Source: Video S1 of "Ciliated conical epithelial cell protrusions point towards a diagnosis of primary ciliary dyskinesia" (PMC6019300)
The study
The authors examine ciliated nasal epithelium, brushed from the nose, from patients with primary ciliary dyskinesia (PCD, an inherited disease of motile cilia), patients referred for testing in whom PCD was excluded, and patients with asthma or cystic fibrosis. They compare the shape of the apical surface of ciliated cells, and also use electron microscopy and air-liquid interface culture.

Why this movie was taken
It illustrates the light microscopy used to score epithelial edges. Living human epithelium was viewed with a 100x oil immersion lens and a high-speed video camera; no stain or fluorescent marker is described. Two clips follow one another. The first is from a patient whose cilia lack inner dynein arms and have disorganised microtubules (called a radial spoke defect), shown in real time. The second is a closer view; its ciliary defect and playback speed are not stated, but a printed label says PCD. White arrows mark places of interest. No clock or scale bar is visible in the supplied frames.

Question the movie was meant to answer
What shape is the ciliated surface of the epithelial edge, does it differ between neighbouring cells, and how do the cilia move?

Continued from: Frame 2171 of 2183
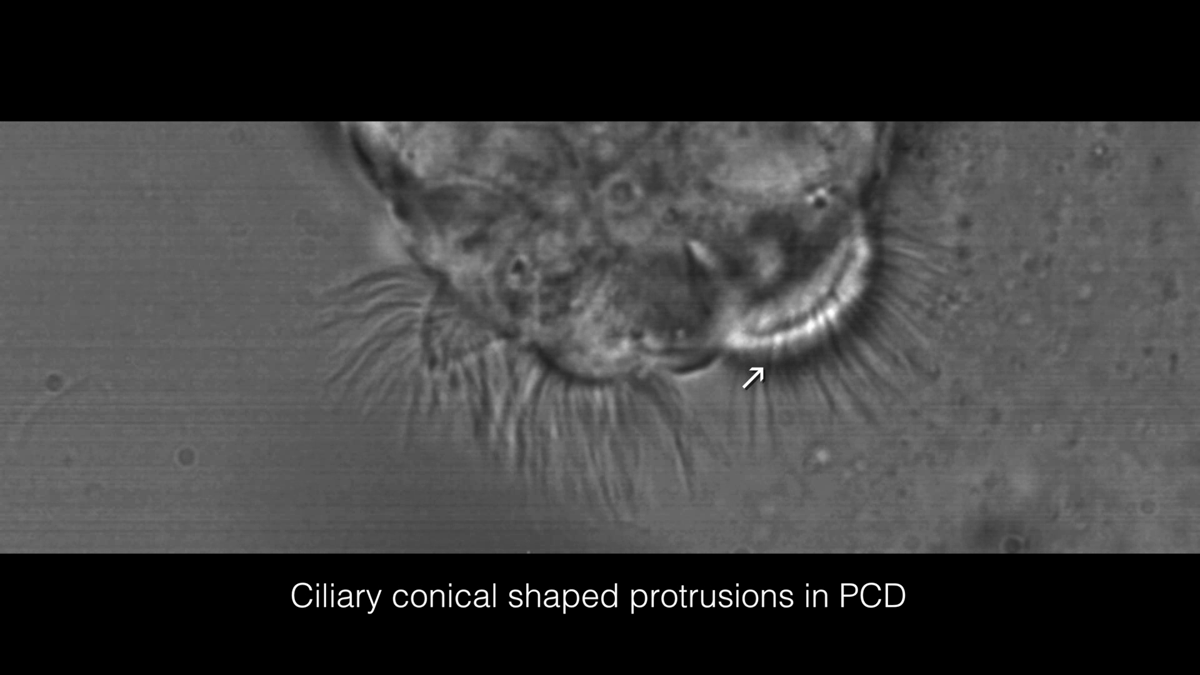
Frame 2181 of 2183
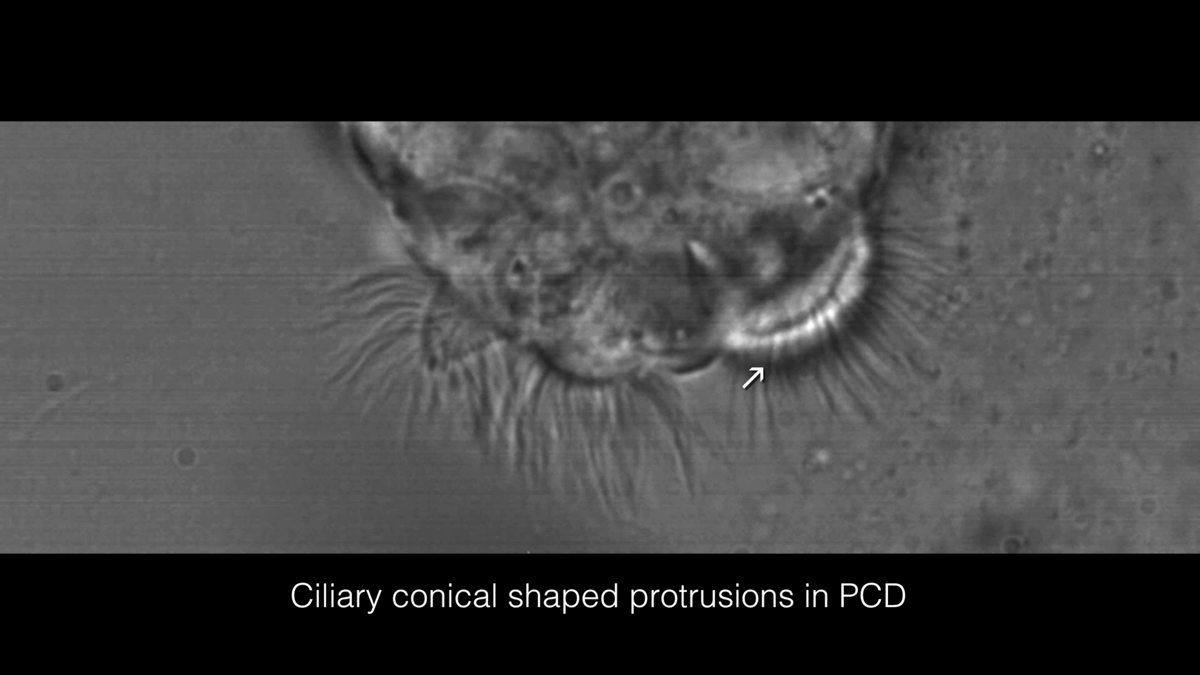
The second epithelium ends as it has been throughout, with cilia holding one posture. Over these closely spaced samples, shafts on the broad convex cell and on its longer-ciliated neighbours keep their lean and spacing, and the striated basal row, the small bare bulge and the distant mound hold their outlines. These frames still belong to the repeated showing, so they add nothing new to the case for static or barely moving axonemes, whether from failed dynein-driven sliding or activity lost after brushing.

Only the fluid shows change. The faint strand fades, returns more curved and then straightens, while a small smudge near it shifts slightly and two round bodies beside them stay put. This looks more like thermal flexing and jiggling than a stream driven by cilia, although the fixed bodies may be stuck to the glass. The strand could be mucus or perhaps a shed cilium. The different apical profiles persist without visible beating, their cause still unresolved.

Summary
Airway cilia turn dynein-driven microtubule sliding into bending, while radial spokes and the central pair help control that bend. Basal bodies in an actin-rich cortex anchor them to each columnar cell. In the first clip (frames 1 to about 765), the cilia were motile along almost the whole edge, both tufts included: on the rounded end cell, groups of shafts tilted, clumped and separated over fixed bases (frames 41–121, 401–426). No shared sweep was visible, which fits sliding force that is poorly controlled. Outer dynein arms probably supply it, since other patients with this type of defect keep them and beat stiffly with reduced amplitude (PMC11274998). Two raised tufts persisted as brief jolts shifted and blurred the strip (about frames 33, 133 and 429). The recording restarted at about frame 573, so the rest of the clip is a repeat. A dissolve (about 765–797) then led to a second epithelium, a recording of about 545 frames that restarts near 1329 and 1873. Its cilia held nearly one posture while a strand and particles moved in the fluid, so it was live. Failed dynein-driven sliding or activity lost after brushing could explain this. Its cells kept a broad convex apex, a small bare bulge and a distant mound.

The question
The movie answers partly. The ciliated edge is uneven, and neighbouring cells differ: domed tufts rise beside flatter apices (frames 1, 401), and a wide convex apex shares a cluster with a small mound (frame 1071). The convex apex is the clearest true cell shape. The tufts and mound may be conical apices, as the label says, or ciliated cells overlapping in depth. The first clip's cilia bend without visible coordination (frames 41–121, 401–426). The second's are static or nearly so: their shafts stray no further than the cell borders do over one full showing (about frames 800–1328), and later frames only repeat it. Sparse samples give no beat frequency or stroke for the first clip, and without controls the movie cannot link shape to PCD.

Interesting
First, uneven apical profiles persist both under bending cilia and under nearly still ones. The cortex or cell packing may set them, rather than moment-to-moment beating. I am confident of the persistence within each recording, not the cause. Three-dimensional imaging of membrane, actin and basal bodies would separate protrusion from overlap. Cultures regrown from the same patients would test whether brushing makes the shapes, but are a poorer test of stillness, since culture alone can turn twitching PCD cilia static (PMC3934921).

Second, neighbouring cilia lean in different directions in the first clip, and in the second some cells seem to carry longer cilia than the convex cell. Basal bodies may be poorly aligned, or maturity may vary. Confidence is low, because curvature and focus also alter lean and apparent length. Electron microscopy of basal feet and length measurements in three dimensions would test this.

Third, the small bulge beside the convex cell seems bare of cilia. It could be a non-ciliated cell or a bleb from injury, which might also bear on the stillness. Confidence is low; viability dye, cell-type markers and ATP reactivation of permeabilised cilia would help.

